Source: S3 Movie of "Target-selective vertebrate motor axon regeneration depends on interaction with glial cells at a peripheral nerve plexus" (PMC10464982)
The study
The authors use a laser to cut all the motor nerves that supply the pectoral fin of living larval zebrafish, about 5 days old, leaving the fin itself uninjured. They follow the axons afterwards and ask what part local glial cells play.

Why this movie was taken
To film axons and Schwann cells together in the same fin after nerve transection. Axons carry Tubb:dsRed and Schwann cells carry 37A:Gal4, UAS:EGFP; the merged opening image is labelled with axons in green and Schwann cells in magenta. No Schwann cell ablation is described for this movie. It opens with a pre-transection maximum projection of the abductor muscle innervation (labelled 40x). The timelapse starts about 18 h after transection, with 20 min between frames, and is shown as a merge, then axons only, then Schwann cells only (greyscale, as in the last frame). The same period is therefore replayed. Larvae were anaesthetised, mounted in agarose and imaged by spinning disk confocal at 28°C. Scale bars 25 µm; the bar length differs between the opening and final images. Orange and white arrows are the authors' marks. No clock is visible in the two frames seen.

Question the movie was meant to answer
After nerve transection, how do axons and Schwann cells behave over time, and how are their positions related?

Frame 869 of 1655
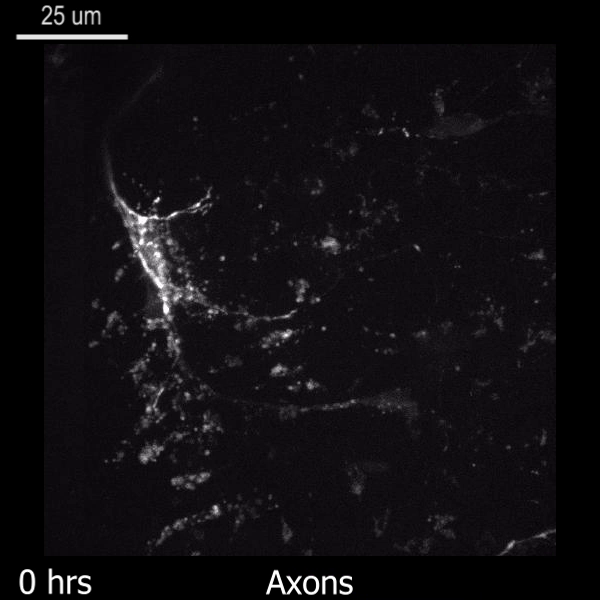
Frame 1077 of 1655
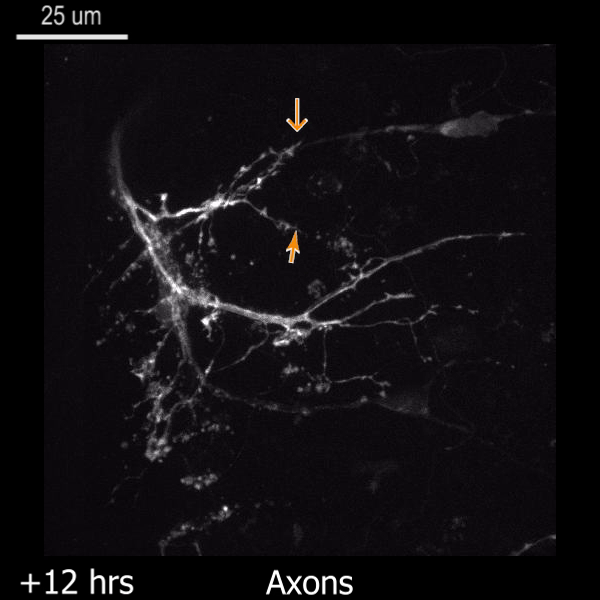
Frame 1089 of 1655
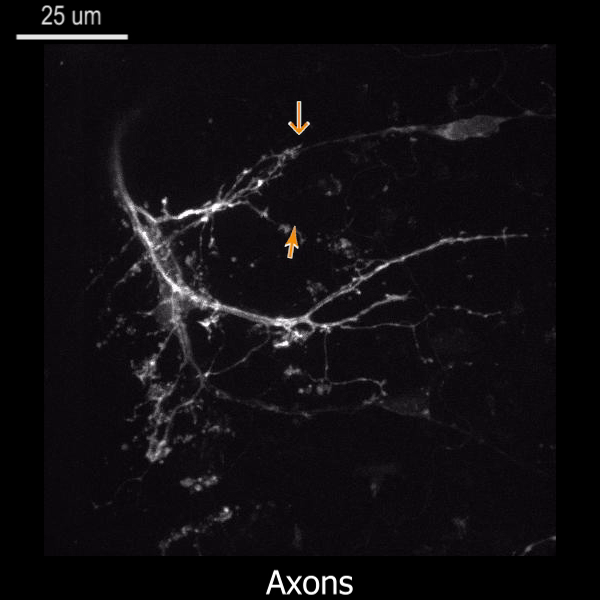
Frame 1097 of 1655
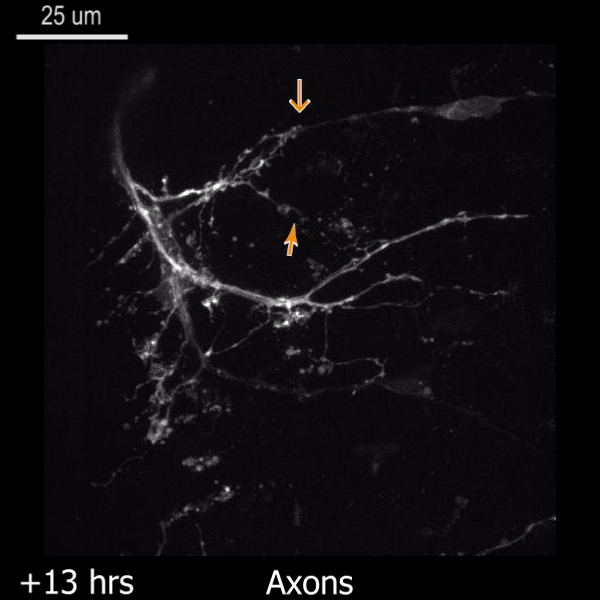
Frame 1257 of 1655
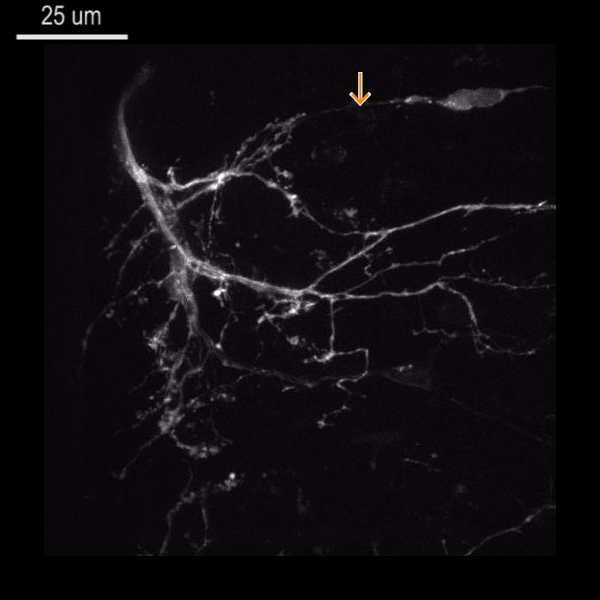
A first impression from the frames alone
Tubb:dsRed signal builds around a distal Schwann cell, separated from the stalled axon front. At 0-4 h bright fragments lie just proximal to this cell body. Later a line appears there and the cell body brightens in the axon channel, while a weak gap remains next to the stalled axon tips. The lower distal Schwann cell body does not brighten in the same way. Signal strongest near the cell body and weak near the axon front is not what an axon advancing from the plexus would most simply give. Inference: this Schwann cell may have taken up axon remnants and spread dsRed through its cytoplasm, or an axon may have arrived from the distal side. Either differs from the earlier preferred reading of a thin pioneer from the plexus.

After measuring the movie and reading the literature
One Schwann cell slowly brightens in axon channel
After fin nerves were cut, one of four Schwann cells whose bodies could be measured cleanly grew about four-fold brighter in the axon channel over 21 hours, starting while the gap between it and the regrowing axons was still nearly dark; why is untested.

After the motor nerves of a larval fin are cut, Schwann cells stay as a scaffold along which axons return. The first reader noticed that one distal Schwann cell on the upper track brightens in the axon channel although the axons seem to have stalled short of it.

The tests that would settle the cause (unsaturated stacks, bleed-through controls, a lysosome marker, a transcript or photoconversion assay) cannot be run here, and the one test for an advancing tip was not significant. What follows is one cell in one fin.

The brightening is real. The upper distal body rises about four-fold, smoothly from the first frame; it is the only strong riser among four interpretable bodies. The lower distal body falls slightly. The middle and lower proximal bodies rise a little, and a fifth body rises but lies under axons. Display gain or drift cannot explain this pattern. Bleed-through alone is unlikely: the unsaturated process beyond the body gains about four-fold while its GFP falls, and the lower distal cell's far processes stay low. When axons reach the middle cell's distal process, the same measure jumps abruptly.

The gap is real early but closes. It holds at most a few grey levels until about 8 h, and a line appears between about 8.7 and 10.7 h. A thin plexus axon may be arriving there, as the authors' arrow implies. It could also explain part of the proximal cap, since the proximal side of the body brightens more than the distal side. It explains less well the body's rise from 0 h and its cell-shaped fill. The distal process is mixed evidence, because most of its rise comes after about 10 h. No axon front is seen coming from the distal side.

My reading is that dsRed probably accumulates inside this Schwann cell (about 0.60), perhaps with a thin axon arriving later. Uptake of remnants, the first reader's idea, remains possible: puncta lie beside the process early, but some persist and their summed signal is several-fold below the body's gain. Before injury the lower distal cell already showed a cell-shaped grey fill, and the upper one little. If that is dsRed, reporter expression without debris is possible, so I prefer expression slightly over uptake. Neither is tested.

The figure of this experiment, Fig 5, and the passages read do not mention it. Debris uptake by zebrafish Schwann cells is known, nearest in PMC4457030. What is left is a slow fill in a single cell, and a caution that axon-channel signal on a Schwann track may not always be axon.

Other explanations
Thin axon from the plexus explaining all or most (0.23). For: gap line from about 9 h, authors' arrow, proximal cap at about 10 h, stronger proximal brightening, weak gap signal from 2.7 h. Against: body rises from 0 h; cell-shaped fill; gradual distal rise, unlike the abrupt MID axon arrival.
Axon remnants taken up (0.22, within the 0.60 above). For: early puncta; known Schwann cell behaviour. Against: puncta persist and are dim; phagocytosed debris is usually punctate (established knowledge).
GFP bleed-through as sole cause (0.12). For: body GFP is saturated so a rise there would be hidden; early UD and LD signal may be bleed-through. Against: on the unsaturated distal process axon-channel signal rises about four-fold while GFP falls; the ratio rises 0.045 to 0.28, though part of that is the falling GFP after the 13 h imaging jump; GFP-saturated MID and LP bodies show little.
Axon from the distal side (0.03). No inward front seen, but the distal edge of the field is only about 20 um away.
Display gain, focus or bleaching (0.02). Background and LD fall while UD rises.

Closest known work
Nearest: PMC4457030 (opened, searched passages). Laser-cut zebrafish lateral line with EGFP Schwann cells and mCherry axons; Schwann cells phagocytose axon debris. Same labels and injury type. Left as new: a slow, cell-shaped rise of the axon reporter in 1 motor-fin Schwann cell, cause unknown.
PMC4214607 (opened, searched passages): Schwann cells appear to engulf labelled axon membranes 1 day after neurectomy; discrete debris and vacuoles.
PMC4109997 (opened, searched passages): glia and motile cells take up mCherry from degenerating sensory axons.
PMC3780720 (opened, searched passages): leukocytes are the main clearers of axon fragments.
PMC7873084 (listing only): Schwann cell precursors can give rise to neurons; distant background.
Searches for a neuronal tubulin reporter in Schwann cells or axon-to-Schwann protein transfer found no match; these searches cover titles and abstracts only.

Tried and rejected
Front-order test in the gap: ordered by eye in mean profiles, not significant in either; no advancing tip claimed. Fragment-to-soma budget: suggestive only. S2 as replicate: no Schwann marker. LM as a second case: overlain by axons, so neither for nor against. Earlier wording that the rise precedes any gap signal was dropped: one measure shows 2-3 levels in the gap from 2.7 h and hinge fits put gap onset as early as 6.6 h. Excluded: frame t=62 flash; orange arrows in the 5-7 h kymograph; the last distal kymograph bin, which runs off the image edge.

